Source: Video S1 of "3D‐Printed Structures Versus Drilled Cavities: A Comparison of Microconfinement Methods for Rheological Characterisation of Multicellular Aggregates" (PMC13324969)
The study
The authors grow multicellular aggregates of the human pancreatic cancer cell line PANC-1 on dishes coated with PolyHEMA, a polymer that reduces cell adhesion. They hold the aggregates in 3D-printed truncated cones or drilled cylindrical cavities and measure their mechanics by atomic force microscopy.

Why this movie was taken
It shows a three-week-old aggregate of PANC-1 cells only, on an uncoated Petri dish, with neither PolyHEMA nor a confining structure under or around it. It is a single-panel greyscale time-lapse that appears to be transmitted light, with no fluorescent marker described. There are 108 frames; the frame interval, total duration, objective and scale are not given, and no clock or scale bar is visible in the frames shown.

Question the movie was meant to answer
How do an unconfined aggregate and its cells behave over time on an uncoated dish?

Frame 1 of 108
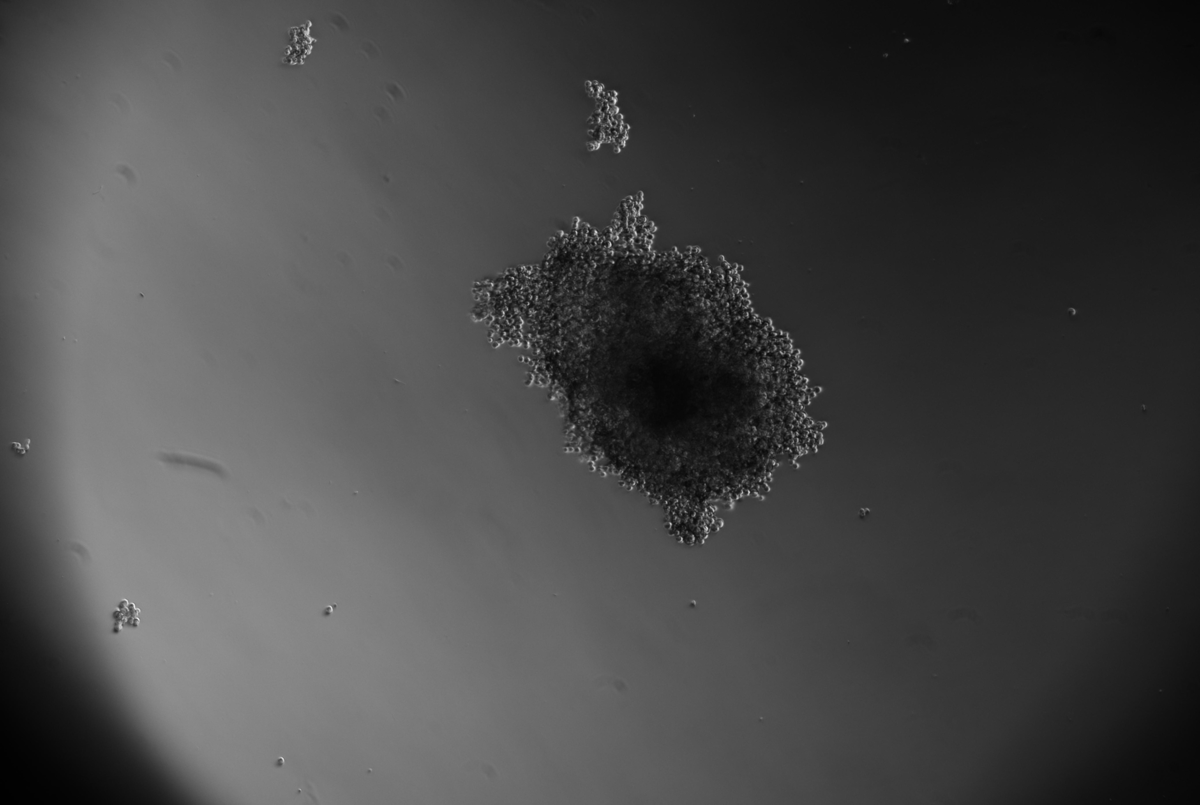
The aggregate is a loosely cohesive mound of PANC-1 cells, an epithelial-derived pancreatic cancer line, newly faced with a surface its cells may be able to grip. PANC-1 cells are known to bind one another through cadherins and to hold a substrate through integrins, while actomyosin tension rounds and compacts the tissue. On PolyHEMA, the cell–cell bonds have little competition. An uncoated dish lets substrate adhesion compete with them, so the movie tests whether the aggregate stays rounded and compact or attaches and spreads, as other aggregates do when they "wet" an adhesive surface.

At this point cell–cell contact still sets the form. Cells along the margin remain round and individually distinct, like grapes in a bunch, and no flattened cells or protrusions reach onto the dish. The rough, lobed outline, with knobs of cells jutting from several sides, suggests that tension at the surface has not smoothed the tissue, probably because cohesion is modest. The centre transmits little light because cells are stacked deepest there; dead cells could add to this, but the image cannot show it. Nearby small clusters and single cells, also rounded, probably shed from this or other aggregates, offer an internal comparison for how cells respond with few neighbours.

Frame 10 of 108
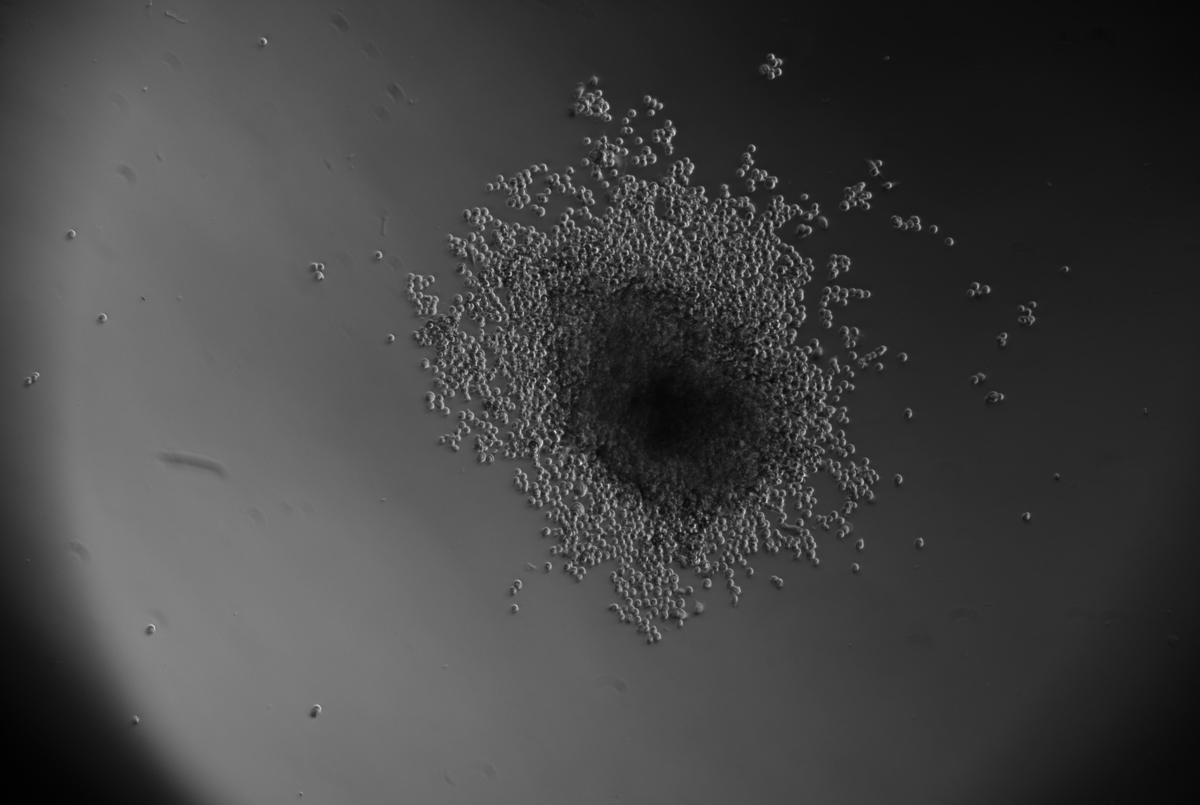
The aggregate is loosening and spilling outward, its cells moving from a deep mound into a thin, gapped sheet around a core that stays in place. The area covered by cells more than doubles, and the halo widens on all sides. The core's outer parts thin and its dark outline shrinks, so redistribution of stacked cells explains much of the growth without proliferation. Pairs, small clumps and single cells separate from the rim, and the cluster above it loosens in the same way, which strengthens the case for weak cohesion.

This resembles the "gas-like" spreading of weakly cohesive aggregates in other work, where cells leave individually instead of as a continuous film. Nearly all cells remain round; only a few at the outer rim look flattened or drawn out by frame 10, so crawling driven by integrin adhesion may be starting but is not established. Weakly attached cells may be slumping or rolling off the mound under gravity, perhaps helped by early adhesion or rounded-cell motility.

Several satellite clusters shift position or disappear between frames, probably drifting unattached, so they are a poorer internal comparison than I first suggested.

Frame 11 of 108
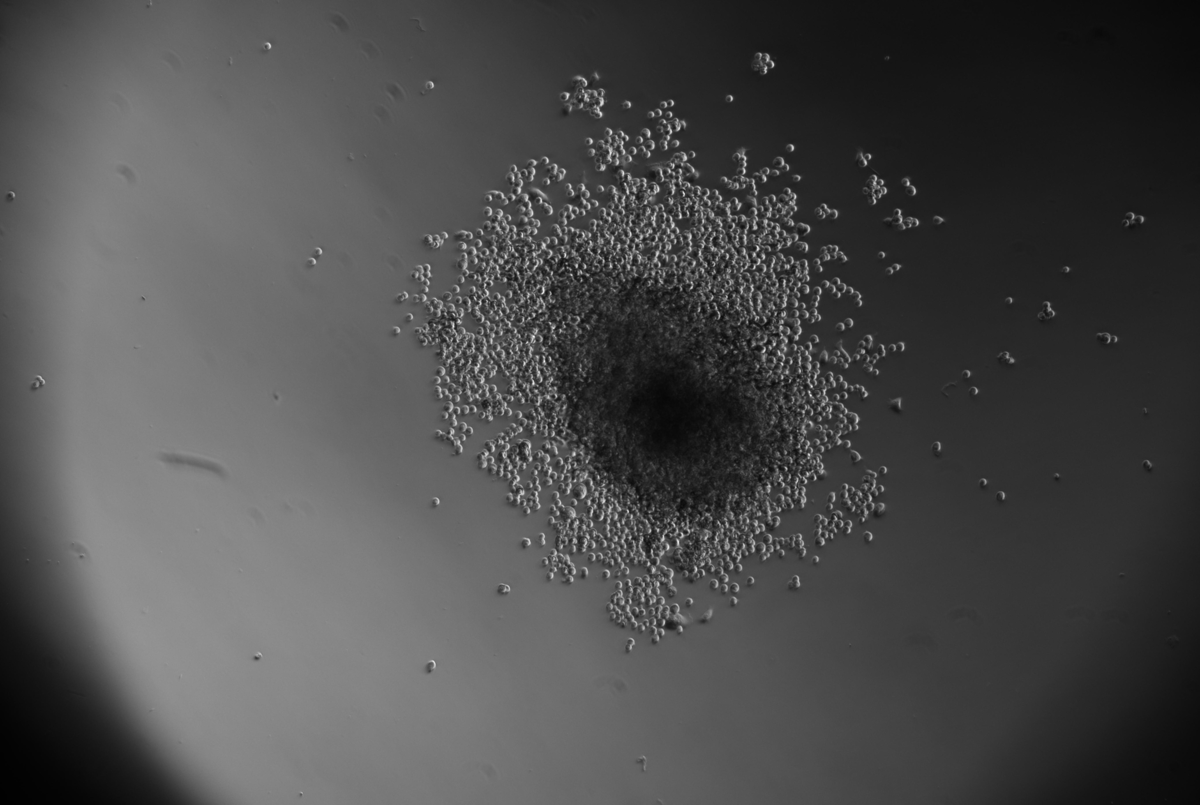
Over this single step the spreading sheet changes its internal arrangement more than its extent. The core holds its position and the outer margin advances little, while rim cells regroup into clumps with wider gaps between them. One clump on the lower right flank now stands further from the sheet. The small clusters beyond the upper margin go the other way, drawing from loose groupings into tighter rosettes. Such tightening suggests that cells still bind and pull on one another, probably through cadherins and actomyosin. My "weak cohesion" reading therefore needs qualifying: detached cells can still cohere, so the dispersal is less gas-like than I implied.

A few cells at the lower and right edges look smoother or more angular than their round neighbours, which might be early attachment and spreading, but one frame cannot establish that. Several isolated cells have moved too far to be matched confidently between frames, consistent with drift of unattached cells, although fast migration between widely spaced frames is not excluded.

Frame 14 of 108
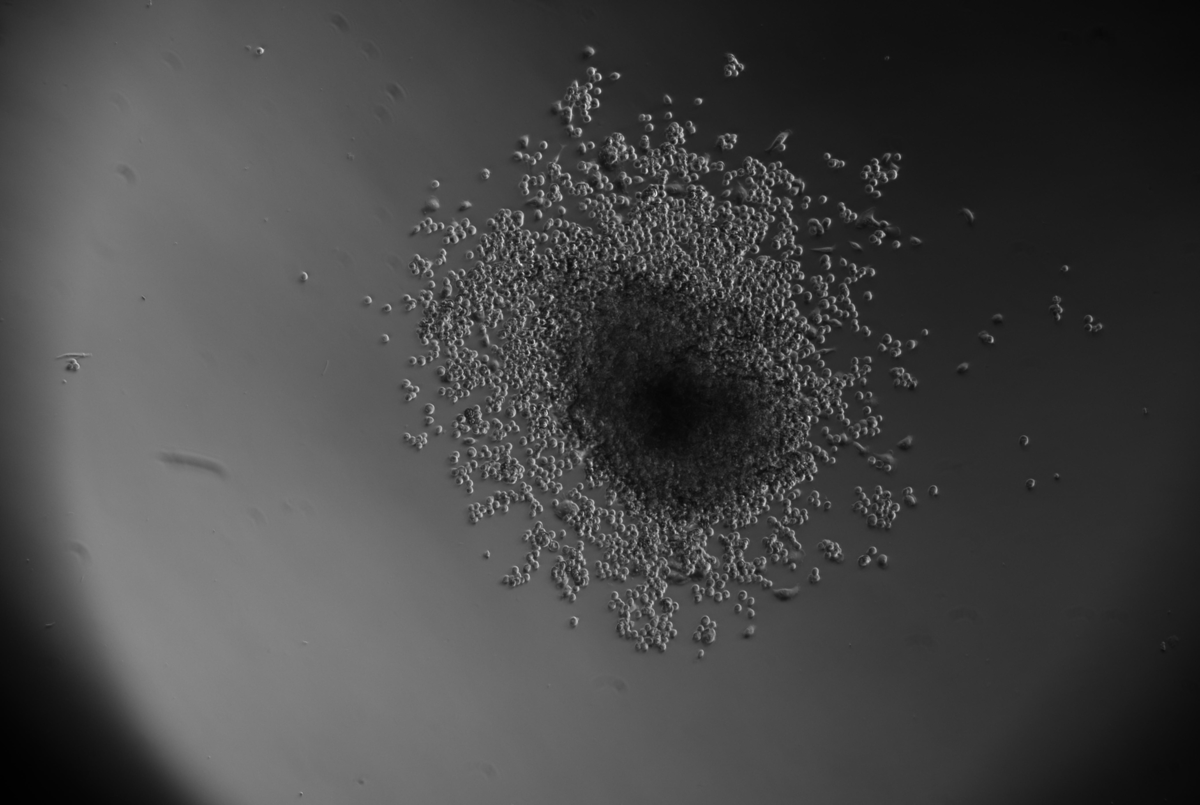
A minority of PANC-1 cells is now gripping the dish and spreading, which strengthens the tentative signs of attachment I noted earlier. Spindle-shaped and flattened cells, only hinted at before, appear in increasing numbers over these frames, mainly in the upper and right margins and in gaps within the sheet. Beyond the right rim, a cell beside a small clump becomes broad, with thin sheets spread on the dish, and holds nearly the same place through frame 14. Such shapes need anchorage and protrusion, so integrin adhesions and actin-driven lamellipodia are probably at work, and slumping under gravity no longer suffices as the whole explanation. PANC-1 is known to have partly mesenchymal traits, which would suit solitary elongated cells.

Most cells nevertheless stay round, and the sheet breaks into more clumps as it edges outward, while the core holds its place. The detached clump on the lower right flank moves slightly further out yet stays together, so cell–cell binding survives locally. The spindle cells are harder to follow between frames: they may crawl quickly or alternate between spread and rounded states.

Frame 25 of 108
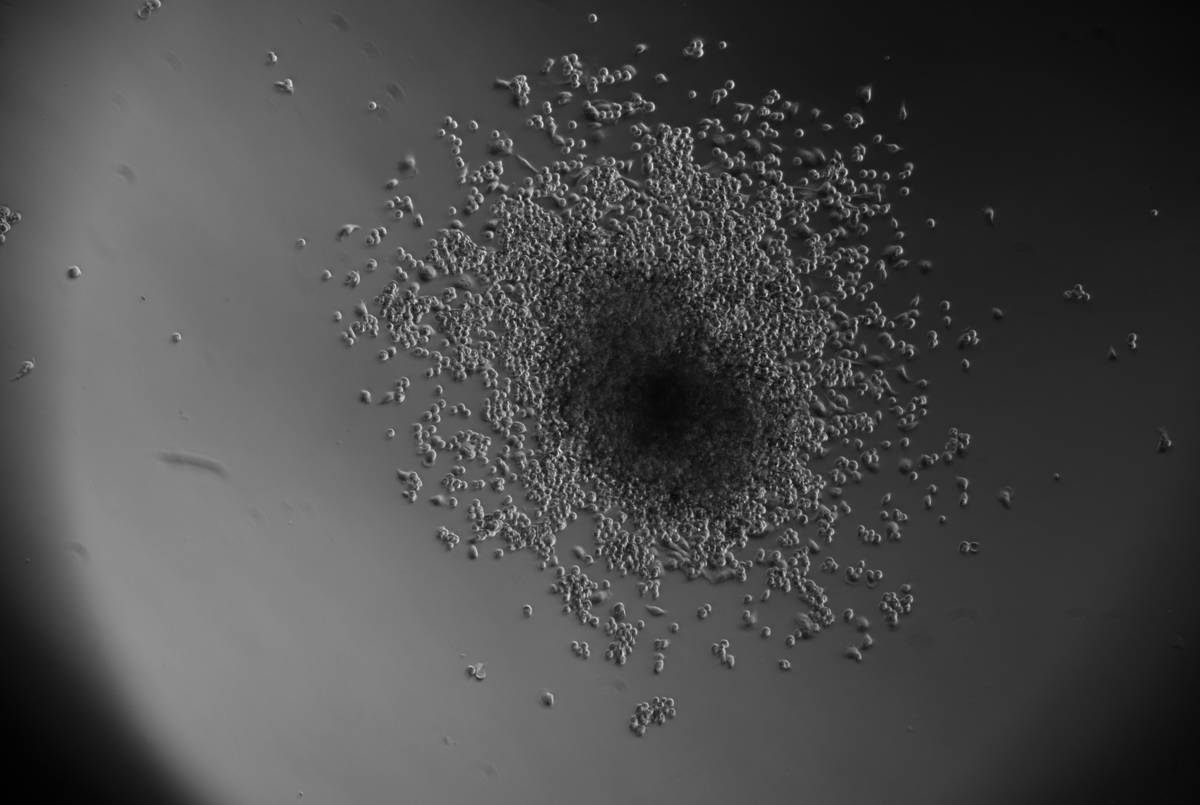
The aggregate keeps feeding a widening halo, with no sign that spreading is stalling, although cells now cover new ground at less than half the pace of the first frames. The rim advances on every side, most on the right and lower right flanks and toward the upper left, and least below. The core's right flank loosens, but the core's outline and darkness hardly change, so its visible loss no longer accounts for the growth. Thinning of the packed zone, hidden layers in the core or cell division could supply the difference; the many paired cells alone do not show division.

Below the aggregate, a compact group of rounded cells leaves the rim and moves clear of it while staying together. Once it is separate, crowding from behind can no longer push it and the mound's slope should matter little, so it is probably either crawling on adhesions hidden beneath it or drifting on fluid flow. Its cohesion again shows that cell–cell bonds survive dispersal.

More cells become elongated within the right flank and upper halo, which fits growing integrin-based anchorage, but rounded cells still dominate. The population therefore scatters as singles and clumps, without forming a continuous epithelial front.

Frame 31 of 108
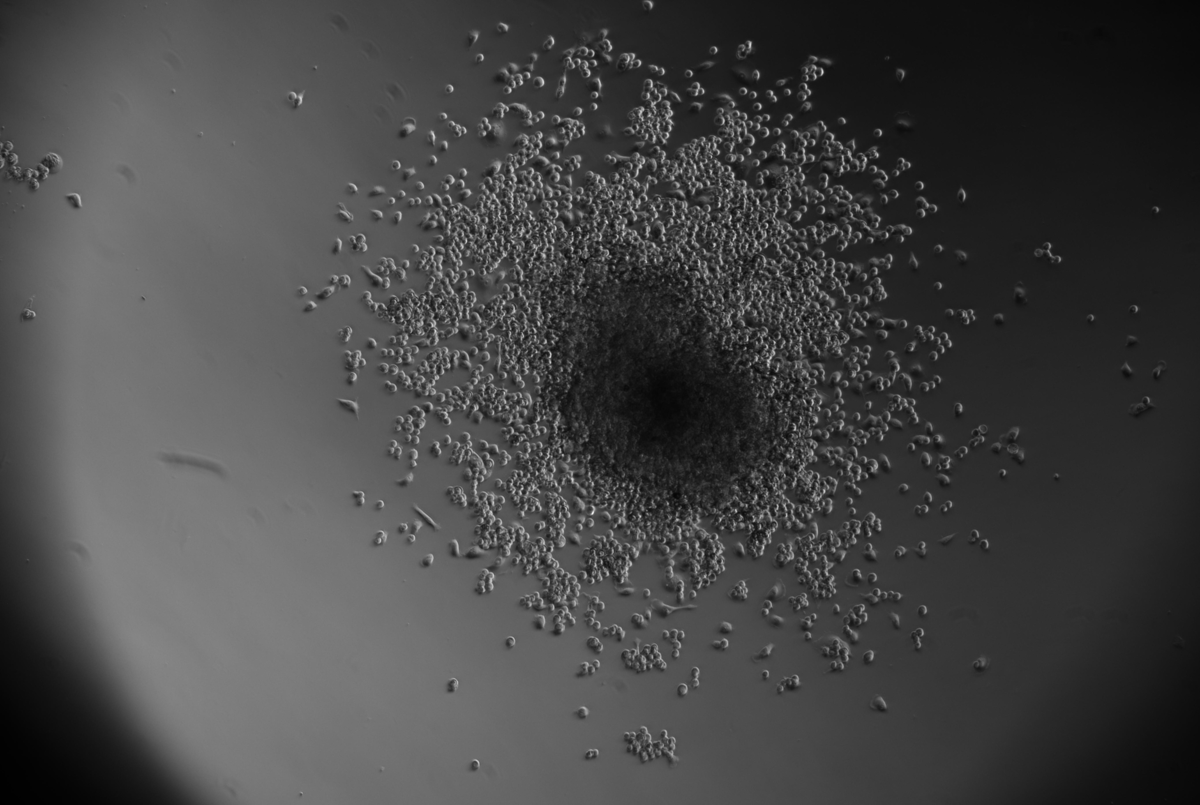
The aggregate keeps dispersing, and its packed zone now sheds whole clumps as well as single cells. At the upper margin, a knob of cells loosens, gathers into a rounded cluster and separates across a gap. Local binding therefore outlasts its links to the sheet, probably through cadherins and actomyosin tension. The rim creeps outward to the left and below, while the core's outline and darkness barely change, so no loss from it is visible.

The detached group below advances a few cell widths and repeatedly changes shape, from compact to elongated to broad, without scattering. Its cells are evidently exchanging positions, and by the end one cell at its leading corner is flattened, which makes active motility more likely than passive drift. A chain of cells enters from the far left, moving toward the aggregate, so movement is not purely outward.

Spindle cells persist as a minority but do not clearly increase, so my earlier reading of steadily growing anchorage was too strong; adhesion may be transient, with cells re-rounding between brief spread phases.

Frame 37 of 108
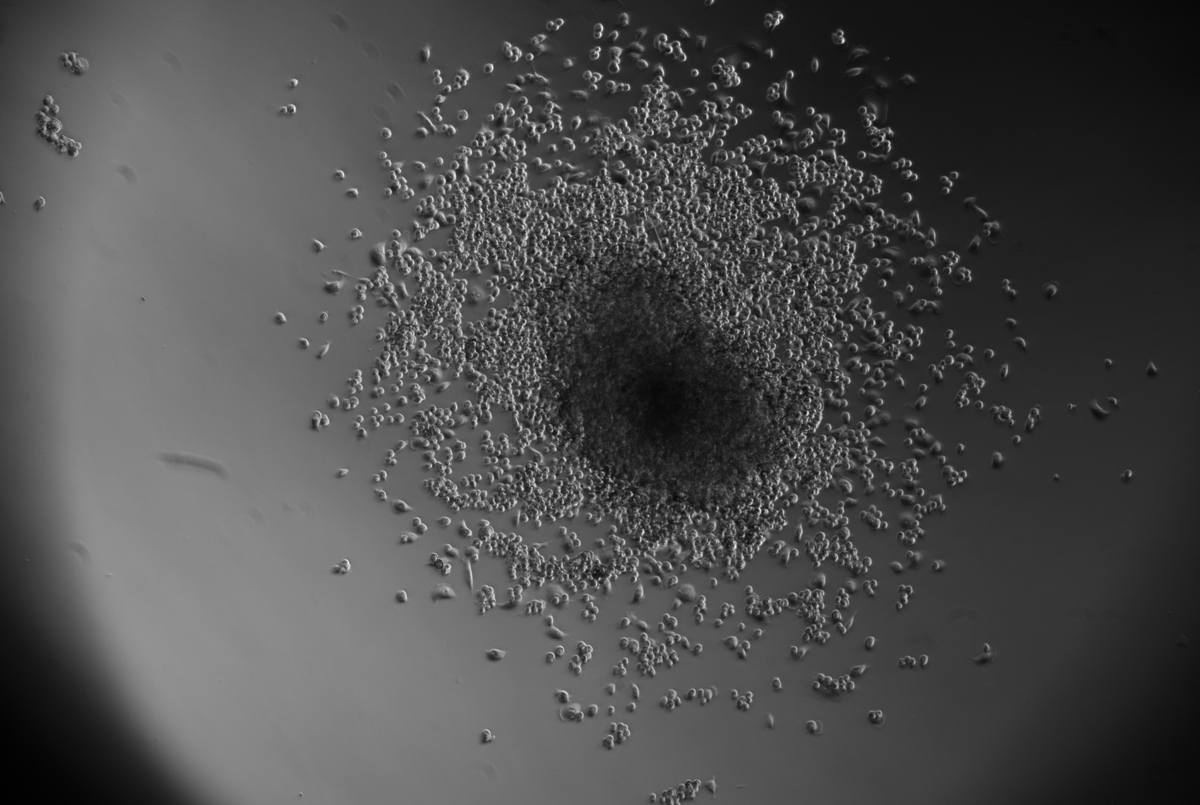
The aggregate continues to disperse, but its cell–cell contacts prove reversible. The knob I described as separating at the upper margin stands apart for a few frames, then loosens as the sheet advances; by now a tongue of cells bridges that gap. Cells there probably remake bonds with whichever neighbours they meet, so my earlier picture of clump shedding was too one-way.

The packed zone above the core becomes more continuous, while at the lower margin rounded clumps break up into smaller groups and singles. The core neither shrinks nor lightens visibly.

The detached group below stretches along its direction of travel and divides: its rear cells stay behind as small clumps, while the main part, compact again, moves on to the edge of view with a flattened cell at its leading corner. A spread cell in front and cells torn off behind suggest that the group is pulled along by integrin-based traction until some contacts, probably cadherin-based, give way; simple drift would explain this less well. The chain at the far left also divides, into a curved string and a small knot that carries a large translucent sphere, probably a swollen, dying cell or a fluid-filled vesicle. Broad cells with thin sheets stand at the left rim, but rounded cells remain the majority.

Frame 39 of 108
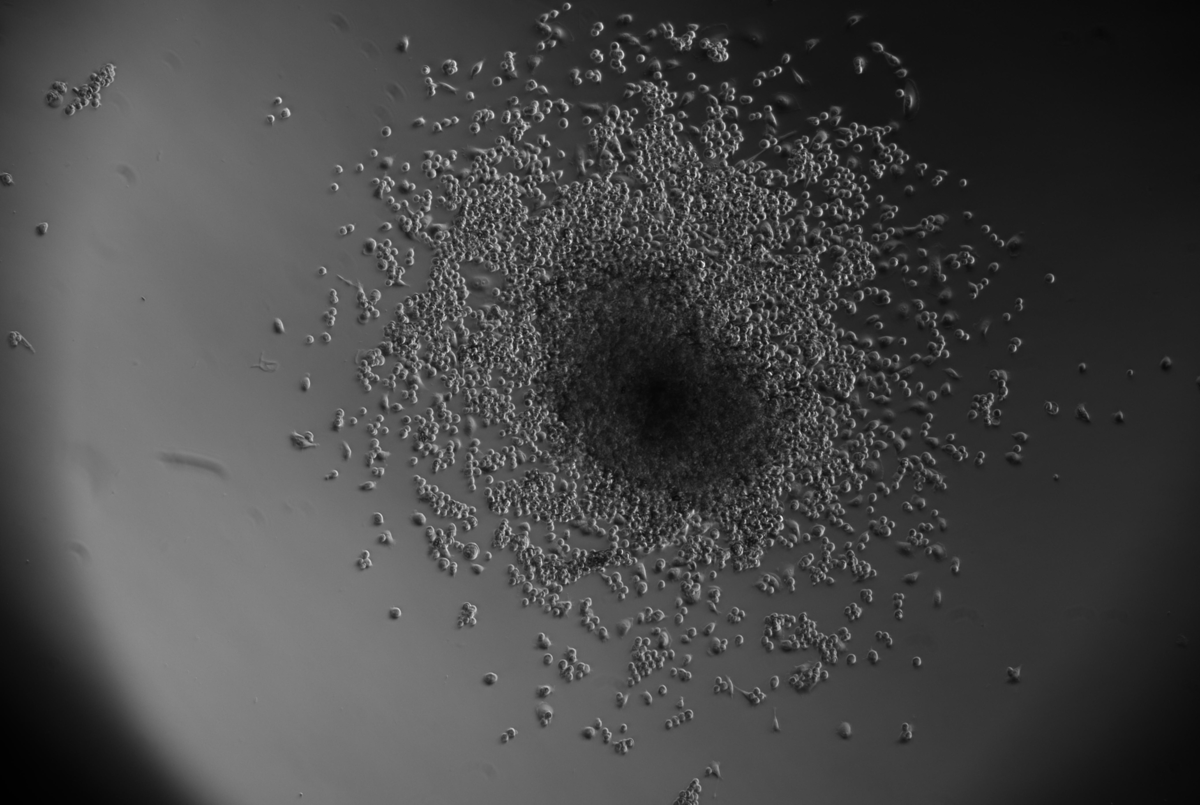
The far-left fragments approach each other again but do not hold together. The curved string swings round until its end lies against, or almost against, the small knot with the translucent sphere. One frame later a gap separates them, and the string has straightened into a cluster reaching up and toward the aggregate. Contact alone therefore does not guarantee rebinding; cadherin bonds may need longer to form, or pulling by the string may have broken them. The string's fast swing shows that its cells stay bound while they turn together, by crawling or on a current. Beyond the right flank, scattered cells gather into a curled clump outside the sheet, so new contacts do form elsewhere.

Closer in, the compact shoulder on the core's right side loses its sharp edge as its cells loosen into the surrounding packed zone, which edges outward there. The dark centre stays put and the core's overall extent does not measurably fall.

A few cells just beyond the left rim are now thin and branched or tailed, and one long, fine process in the upper right halo lasts at least two frames. These shapes imply anchorage to the dish or to neighbours, but round cells still dominate, so adhesion probably remains patchy or brief.

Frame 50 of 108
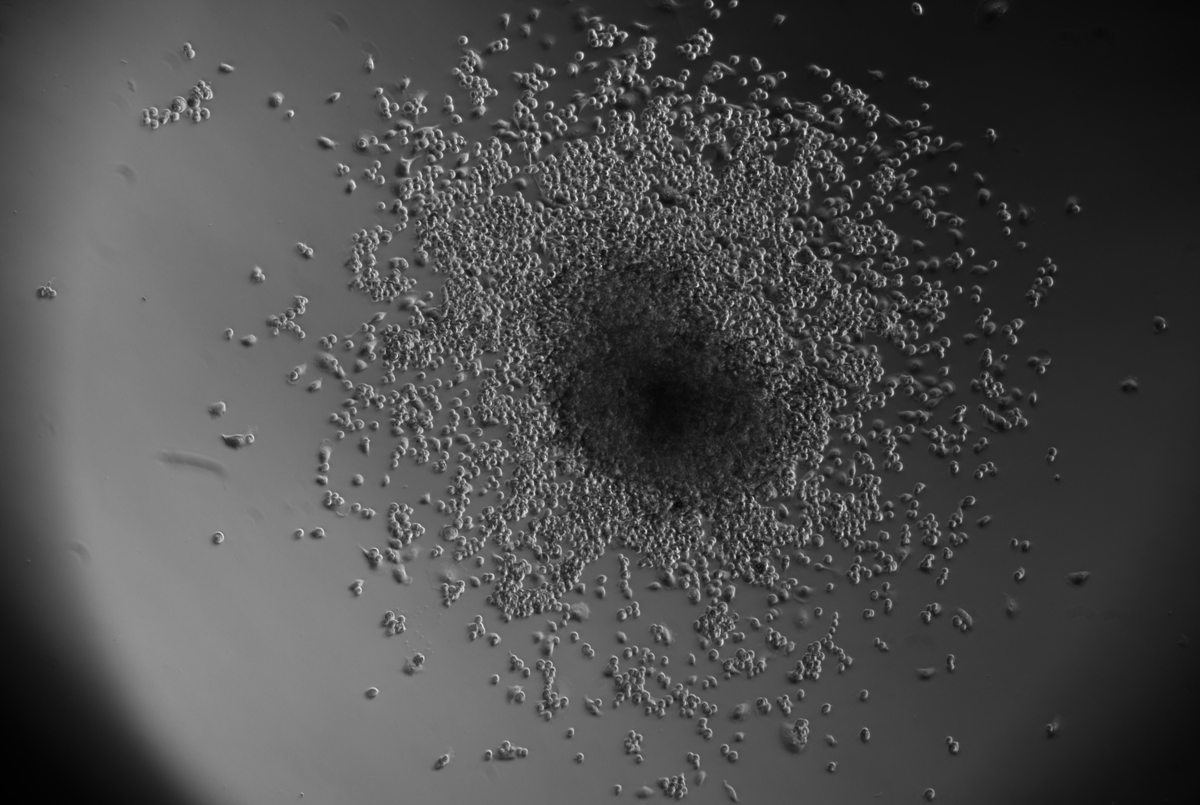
The aggregate keeps widening its halo, while contacts near its core tighten as well as loosen. Above and to the right, packed cells now occupy ground that was sparse at frame 39, and cells populate more of the lower-left halo. The core's right flank, which I described as loosening, regains a compact bulge with a sharper edge, so that loss was not one-way. Local actomyosin pulling or crowding by neighbours could produce the bulge; cell shapes alone cannot separate them.

At the far left, the small knot with the translucent sphere draws away from its former partners and leaves view, so that split is final as far as the movie shows. The remaining cluster moves toward the aggregate over the first few frames, then largely stalls short of the rim while it keeps changing shape. A cell beneath it stands free, seems to rejoin, and later a spread cell separates on the same side before cells are attached there again. Such exchange fits weak, renewable bonds, and the stop-and-go movement fits intermittent crawling, though changing fluid flow remains possible. Neither gives clear evidence of attraction.

Small gaps persist even within the crowded upper sheet, and most cells remain round. Higher density has therefore not produced a flattened, continuous epithelium.

